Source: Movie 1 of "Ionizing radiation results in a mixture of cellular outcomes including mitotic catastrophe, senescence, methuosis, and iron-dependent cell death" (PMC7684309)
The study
The authors expose a panel of mouse cell lines to different doses of X-rays and use dyes, inhibitors and imaging to ask which stress responses and types of cell death follow.

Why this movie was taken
It is one of four movies, one per cancer cell line, made to follow cell morphology over several days after a single 20 Gy dose. This one shows CT26 mouse colon carcinoma cells, which carry a K-Ras G12D mutation. Single panel: phase contrast (grey) with Sytox Green (green), a dye that reports loss of plasma membrane integrity. Cells were plated the day before irradiation; Sytox Green was added 3 h after irradiation and the plate was put in an Incucyte ZOOM at 37 °C (×20, one image per hour). The printed clock runs from day 0, 0:00 to day 6, 15:00; whether zero is exactly the start of imaging is not stated. Field 1.70 x 1.27 mm; scale bar 300 µm. No unirradiated control is shown in this file.

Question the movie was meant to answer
How do the shape and membrane integrity of CT26 cells change, if at all, over the days after 20 Gy, and when?

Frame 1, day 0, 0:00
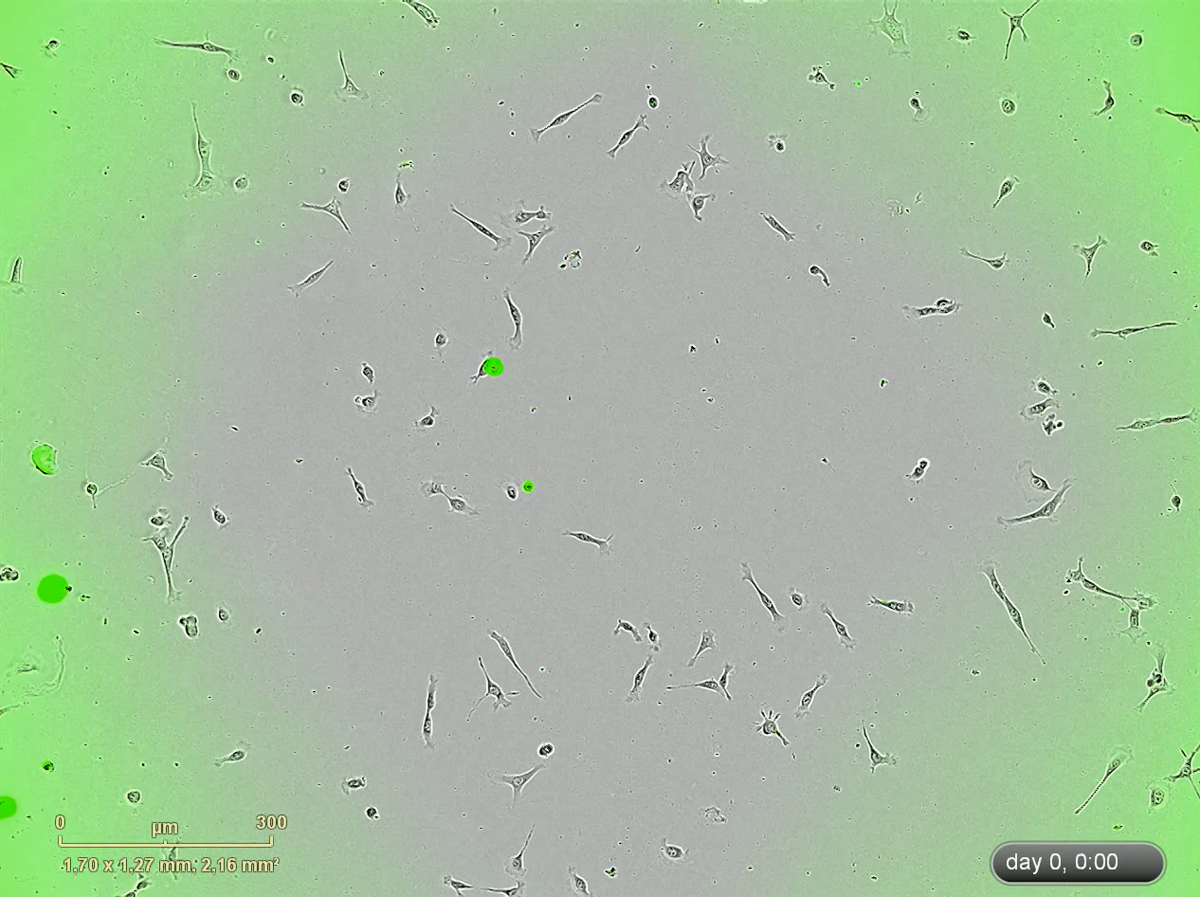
CT26 cells are adherent mouse colon carcinoma cells. K-Ras G12D sustains their growth signalling, while integrin adhesions and the actin cytoskeleton let them spread and crawl. From other work, 20 Gy should cause hundreds of DNA double-strand breaks per cell, activating ATM/ATR signalling that halts the cell cycle. Cells may then repair, stay arrested and enlarge, divide with damaged chromosomes, or die. Sytox Green tests one endpoint: an intact plasma membrane excludes it, and a ruptured one lets it reach nucleic acids and fluoresce. It reports loss of integrity, but not which death pathway led there.

At this point, hours after irradiation if zero is near the start of imaging, most cells still look viable. They are sparse, with plenty of free substrate, and many are spindle-shaped or branched with thin processes, so adhesion and cytoskeleton are working. Smaller, rounded cells among them could be poorly attached, in mitosis or dying; one frame cannot tell. Only a few objects are strongly Sytox-positive, probably cells killed during plating or early after irradiation. The largest smooth discs, one about 45 µm wide and another lying against a spread cell, are probably swollen corpses. The diffuse signal toward the field edges is background, not death. Heavy DNA damage has therefore not yet caused widespread membrane failure or obvious enlargement.

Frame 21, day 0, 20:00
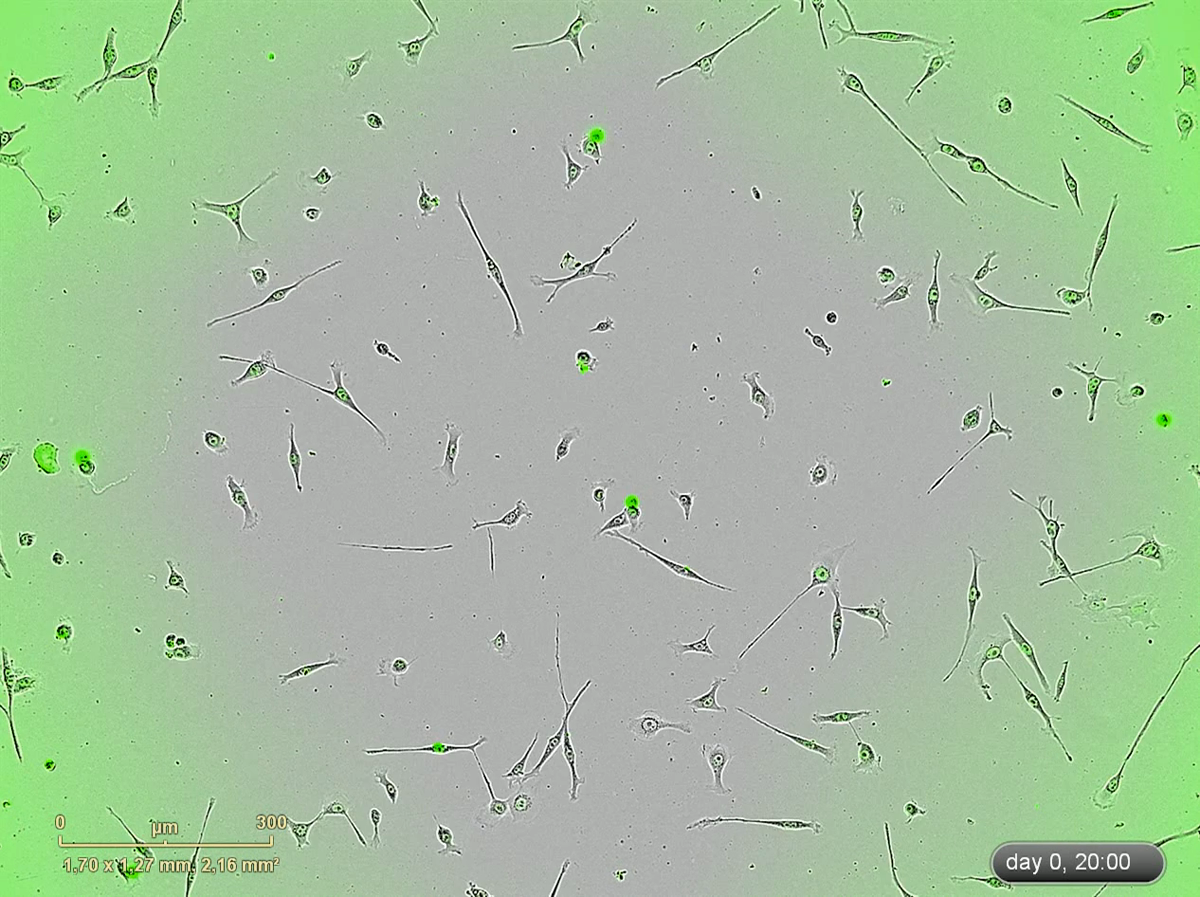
Over these 20 hours most CT26 cells stay alive, attached and motile. They shift position, and many stretch into slender spindles, some over 200 µm long, so actin, microtubules and adhesion turnover still work. Several thin strands lie without an obvious cell body, probably tails that failed to retract as cells crawled on. Without an unirradiated control, radiation cannot be separated from continued spreading on sparse substrate as the cause of elongation.

Cell number rises modestly at most, far short of a clear doubling, which fits a DNA-damage checkpoint slowing division, though cells also cross the field edges.

Bright Sytox objects remain few, so no wave of membrane rupture has begun, but two small rounded bodies that excluded the dye turn positive where they sit at 6:00 and 7:00. The large smooth discs behave as attached corpses. The biggest holds its place while shrinking from nearly 60 to about 30 µm by 4:00, probably as nucleic acid leaks out, and a passing cell picks up the remains at 5:00. Another rides on a crawling cell and shrinks from about 33 to 19 µm between 5:00 and 9:00, so living cells carry dead neighbours and may digest them. Faint nuclear signal in some spread cells could be slight dye entry, but not the bright staining of rupture.

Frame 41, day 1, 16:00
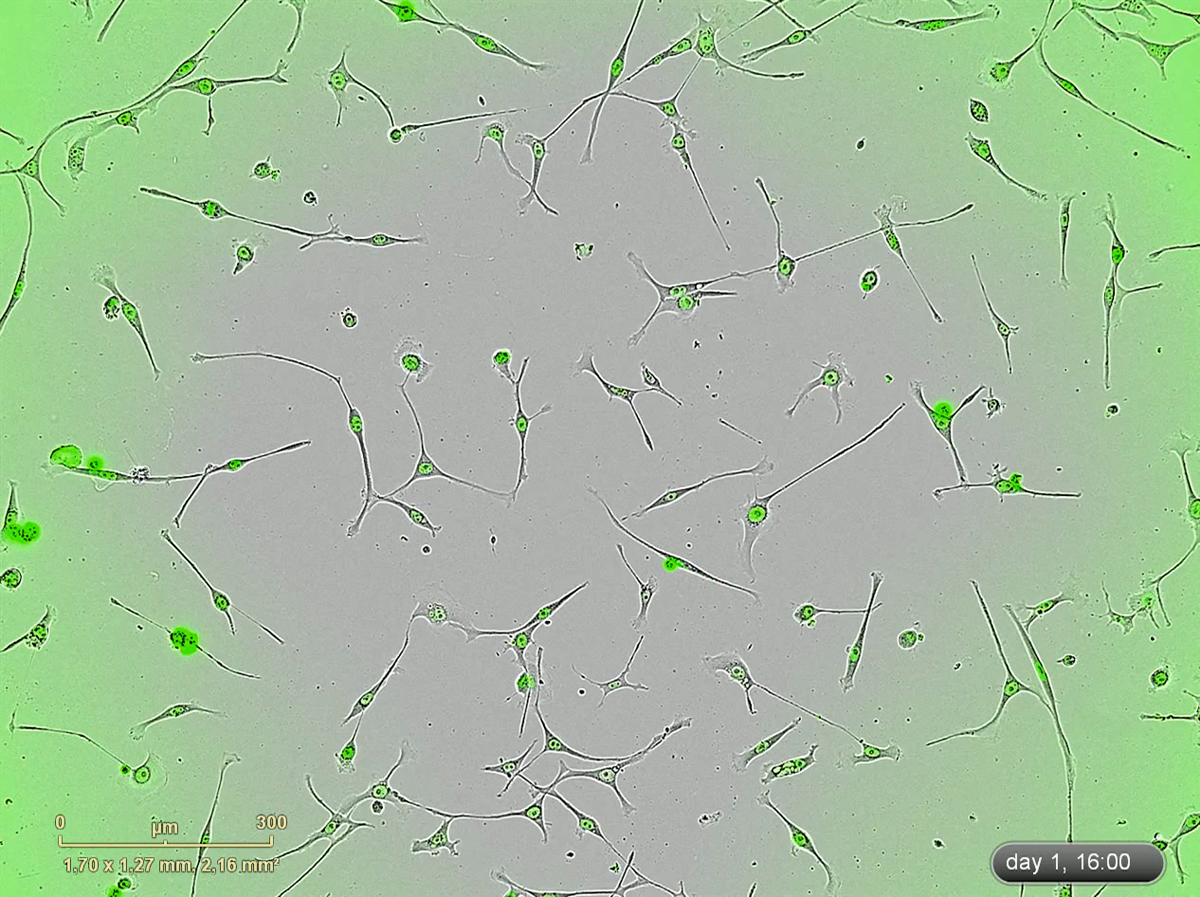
Over these 20 hours the CT26 cells keep remodelling rather than dying en masse. Fewer cells are small and round, and more have larger bodies with processes that can exceed 200 µm and touch neighbours, forming loose chains. Cell number shows no clear rise, so proliferation is probably held back by damage checkpoints while protein synthesis and cytoskeletal assembly continue. Elongation outpacing tail retraction would explain the shape. One cell drew out a thin, beaded strand that was later lost, supporting the trailing-tail reading, though an unresolved division bridge is possible.

Faint Sytox signal now marks many nuclei, yet these cells stay spread and keep moving. This differs from the bright staining of rupture and probably reflects slow dye uptake during long exposure or mild membrane stress. The background stays nearly constant meanwhile, so a display change is an unlikely cause; autofluorescence could contribute.

A few cells do rupture. At lower left a lobed, blebbing body excludes Sytox at day 0, 20:00, is positive an hour later and about 32 µm across by 22:00, which fits apoptosis passing into secondary necrosis. It then stays against living cells for hours as these move or reshape, as an adhering corpse would. Widespread membrane rupture has still not begun.

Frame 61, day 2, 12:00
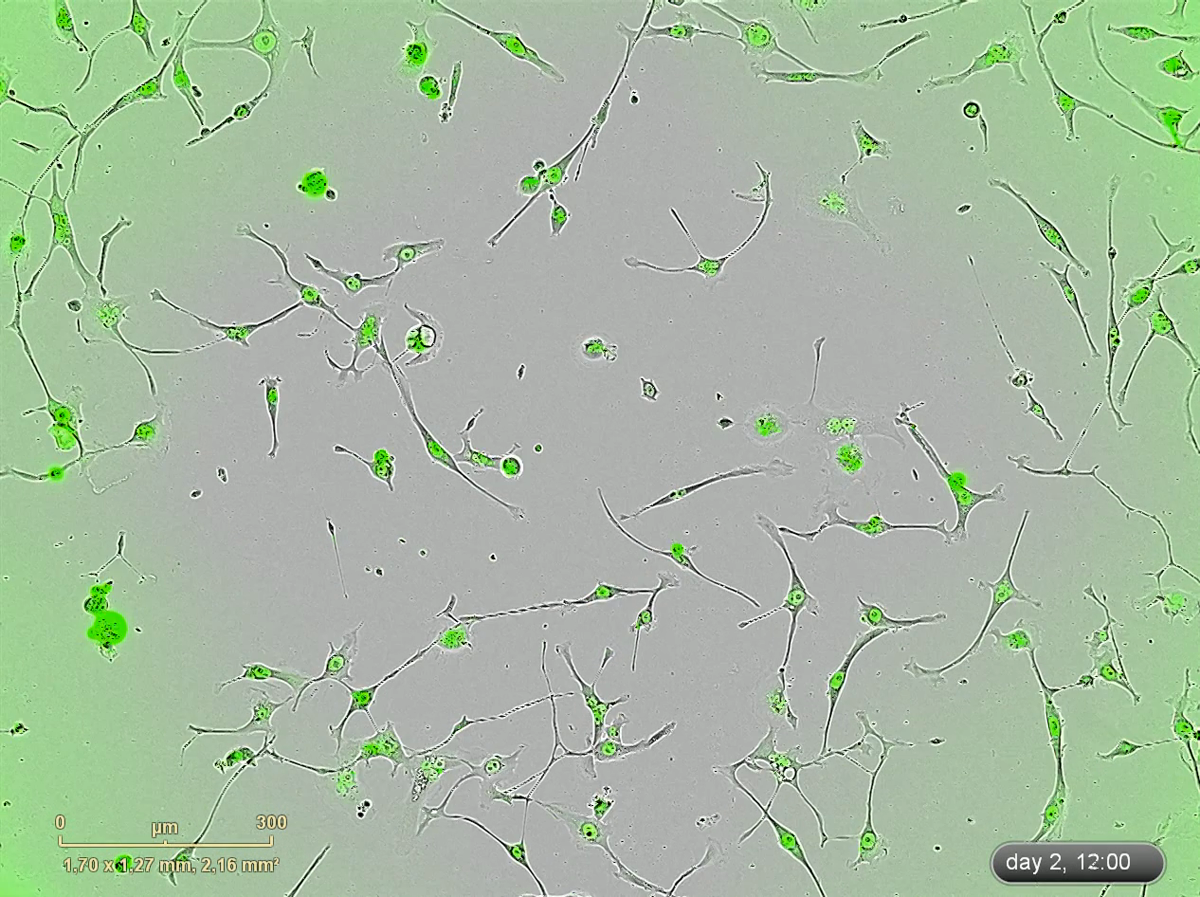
CT26 cells are beginning to diverge: most stay attached and elongated, while a minority flatten into broad, thin-edged sheets with patchy central signal instead of one compact nucleus. Failed mitosis now looks like one source of these. Right of centre, one spread cell rounds up by 9:00 and a neighbour by 11:00; by 12:00 both are flat again with patchy signal, and neither leaves a daughter pair. That fits mitotic slippage, in which a cell leaves mitosis undivided with fragmented or multiple nuclei, although Sytox Green does not resolve chromosomes and rounding alone does not prove mitosis. Cell number still does not clearly rise, so growth without productive division remains plausible.

Near the left of the field, one cell acquires a large clear, phase-bright compartment that persists for about 10 h. A small rounded body touches it for hours beforehand and is no longer separate once the compartment appears, so a cell-in-cell event is possible, as is macropinocytosis.

Death remains scattered. At lower left a cell blebs at 9:00 and a swollen, positive sphere about 50 µm wide occupies its place at 10:00. At upper left a spread cell carries a bright body for about 10 h, then contracts within an hour by 11:00, leaving a bright clump and a thin fibre. Elsewhere, weakly stained cells remain spread and mobile, so this faint signal does not mark rupture.

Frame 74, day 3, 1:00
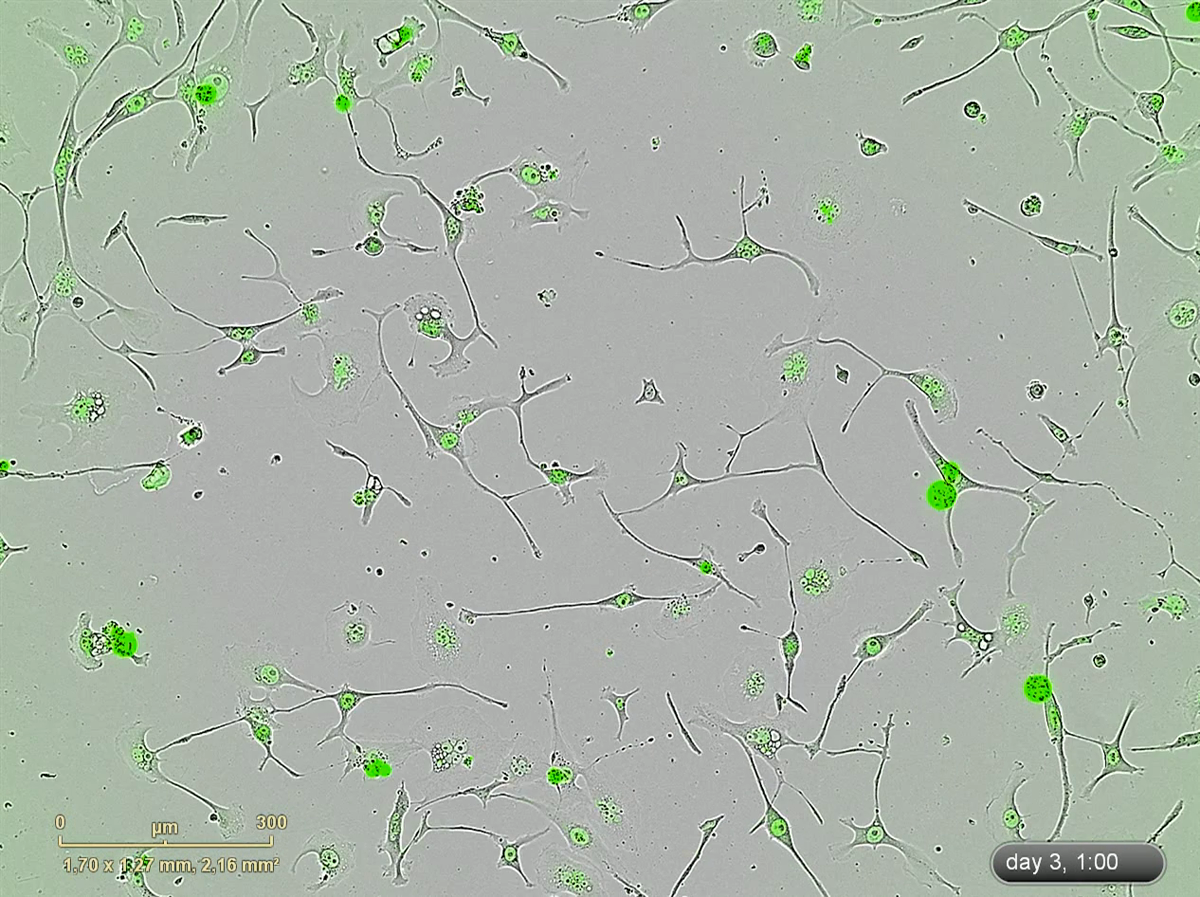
More CT26 cells are shifting from slender spindles to broad, thin sheets, while neighbours remain elongated. Actin and adhesions are therefore still spreading these cells, probably while arrest uncouples growth from division. Flattening fits a senescence-like state, but shape alone cannot establish it. CT26 has unmutated Tp53 but has lost Cdkn2a (PMC4007559), so such arrest would probably rest on p53 and p21 rather than p16. Many flat cells have patchy central signal, keeping slippage plausible.

Membrane failure after blebbing continues in single cells. At right, a blebbing body at 22:00 is a Sytox-positive sphere about 40 µm wide an hour later, and another blebbing body on a branched cell swells and turns positive between 0:00 and 1:00. This fits apoptosis with secondary necrosis. Both spheres sit against cells that remain spread.

At the left, a round cell appears on empty substrate and flattens within about 5 h, then shows clear vacuoles. It probably settled and reattached, so rounding here need not mean death. The earlier vacuolated cell now holds several smaller compartments and survives; vacuoles also appear in others, suggesting altered endocytic or lysosomal traffic.

The large lower-left clump travels with an attached cell that repeatedly changes shape and ends flat and vacuolated, supporting adhering or engulfed remains. Faint nuclear signal weakens with the background, so this is probably display scaling, not membrane recovery.

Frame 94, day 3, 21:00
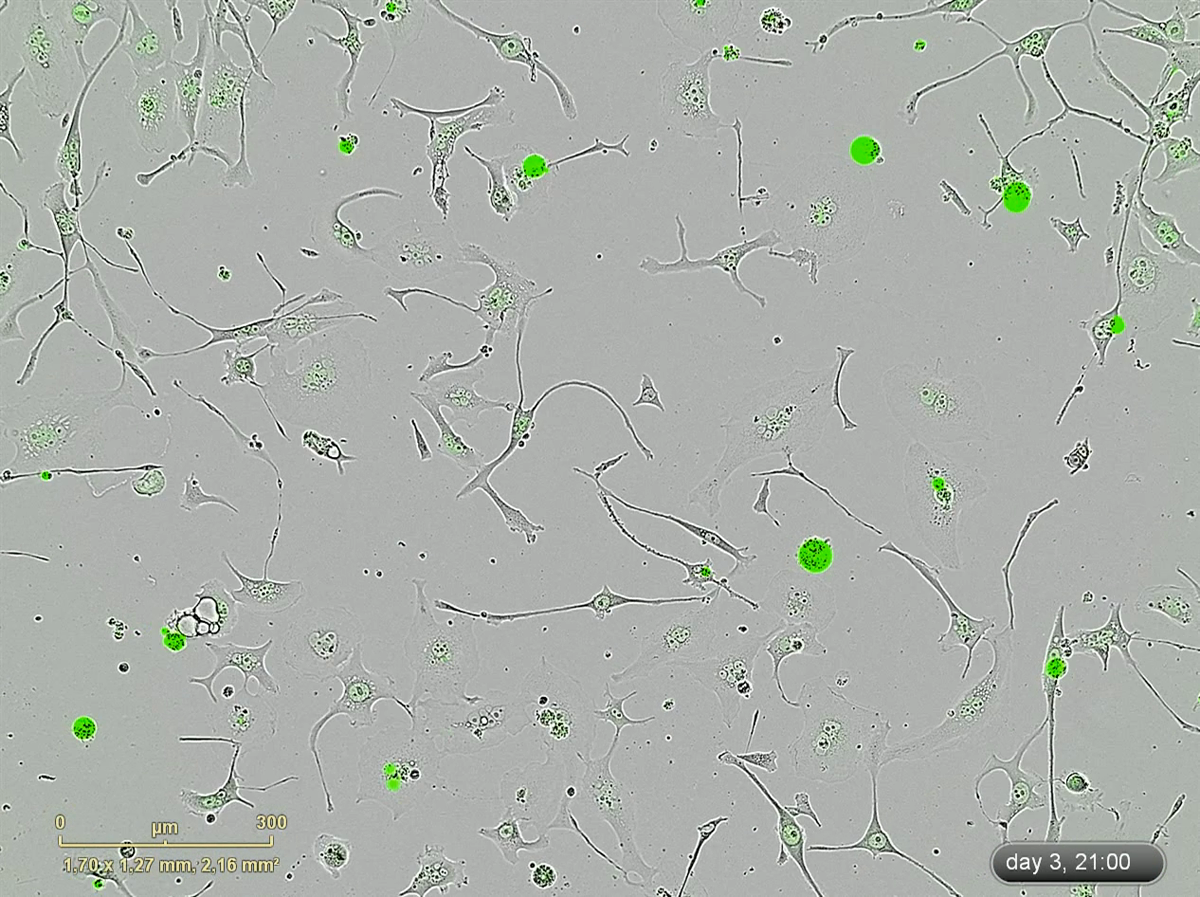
CT26 cells now lose membrane integrity more often where they sit, although most survivors continue to flatten. Three small, dark, rounded or blebbing cells in the upper field give way to swollen, strongly Sytox-positive spheres about 40 µm wide, appearing at 2:00, 3:00 and 6:00. Near the centre, a flat cell with lobed or multiple nuclei contracts at about 13:00, blebs at 16:00, and a sphere nearly 50 µm wide occupies its place at 17:00. Contraction or blebbing followed by swelling fits apoptosis with secondary necrosis, but other lytic deaths remain possible.

Elongated cells also shed parts of themselves. The branched upper-central cell contracts at 10:00 and separates from its long processes, which are left as pieces without evident nuclei; the nucleated body excludes bright dye and spreads again in place within hours. Traction on overstretched processes probably severs them, and the cell survives, so contraction does not always commit a cell to death.

At the right, a spindle cell flattens while its attached bright body shrinks into smaller pieces, suggesting corpse engulfment and digestion. The lower-left carrier develops much larger vacuoles yet stays mobile and excludes bright dye.

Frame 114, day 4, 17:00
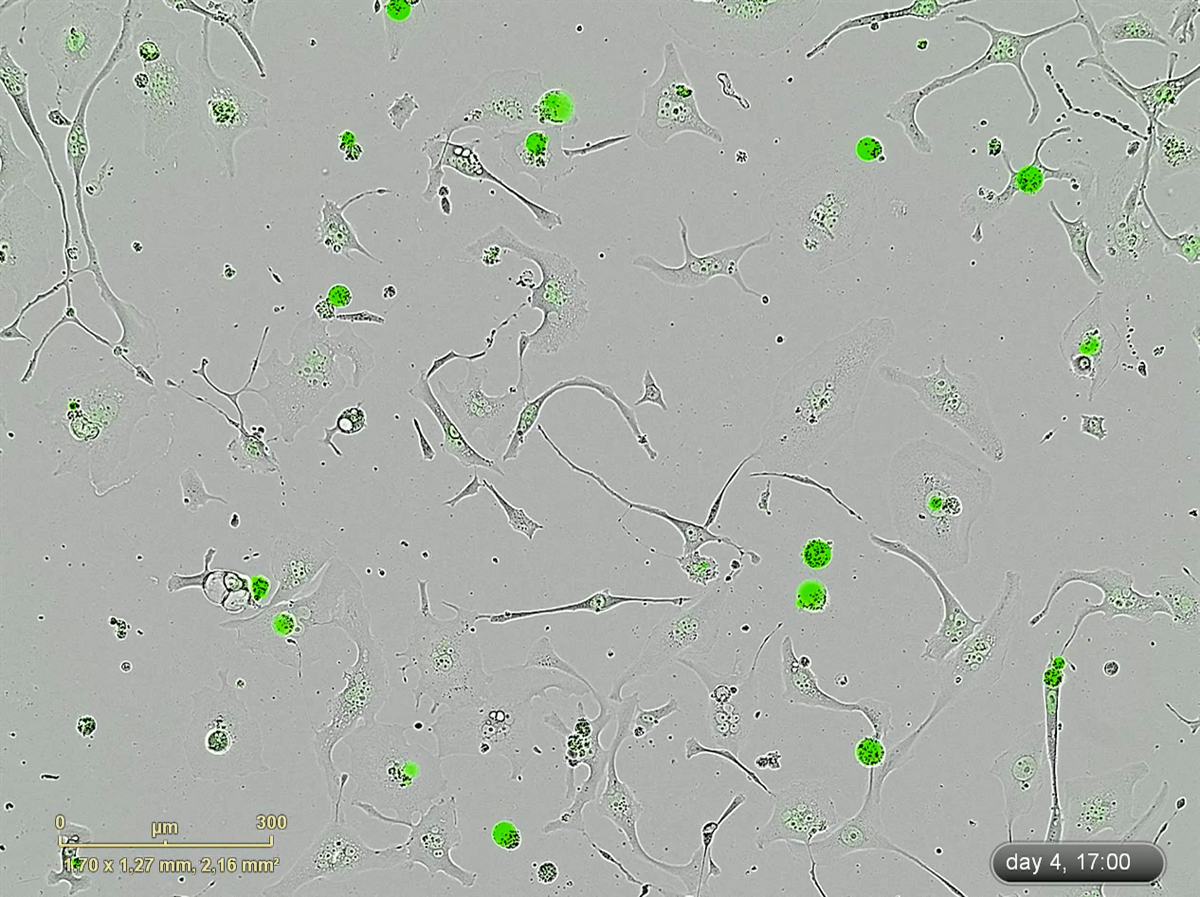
CT26 deaths continue one cell at a time, in a clear order: contraction and blebbing precede membrane failure. Left of centre, elongated neighbours still spread at 7:00 have become rounded, blebbing bodies that exclude Sytox by 10:00; one is swollen and Sytox-positive at 11:00. Near the centre, a blebbing body that appears at 11:00 rounds up and turns positive between 14:00 and 15:00. Blebbing cells therefore keep their membranes intact for one to a few hours. This strengthens apoptosis with secondary necrosis, though caspase activity is not shown.

Survivors may be clearing corpses. At upper left, a bright sphere that appears at 3:00, after a cell there contracts and blebs, shrinks and has lost most of its signal by 14:00 over a flat cell, fitting engulfment and DNA digestion. A flat, multilobed or multinucleated cell above the centre blebs at 10:00, then leaves only a small granular remnant beside a broad neighbour, without an observed bright-sphere stage. Isolated corpses also shrink or dim, so momentary Sytox counts underestimate cumulative death.

Most remaining cells are broad or elongated, and the vacuolated carrier persists. Several thin processes bead and fragment, probably as their cytoskeleton fails.

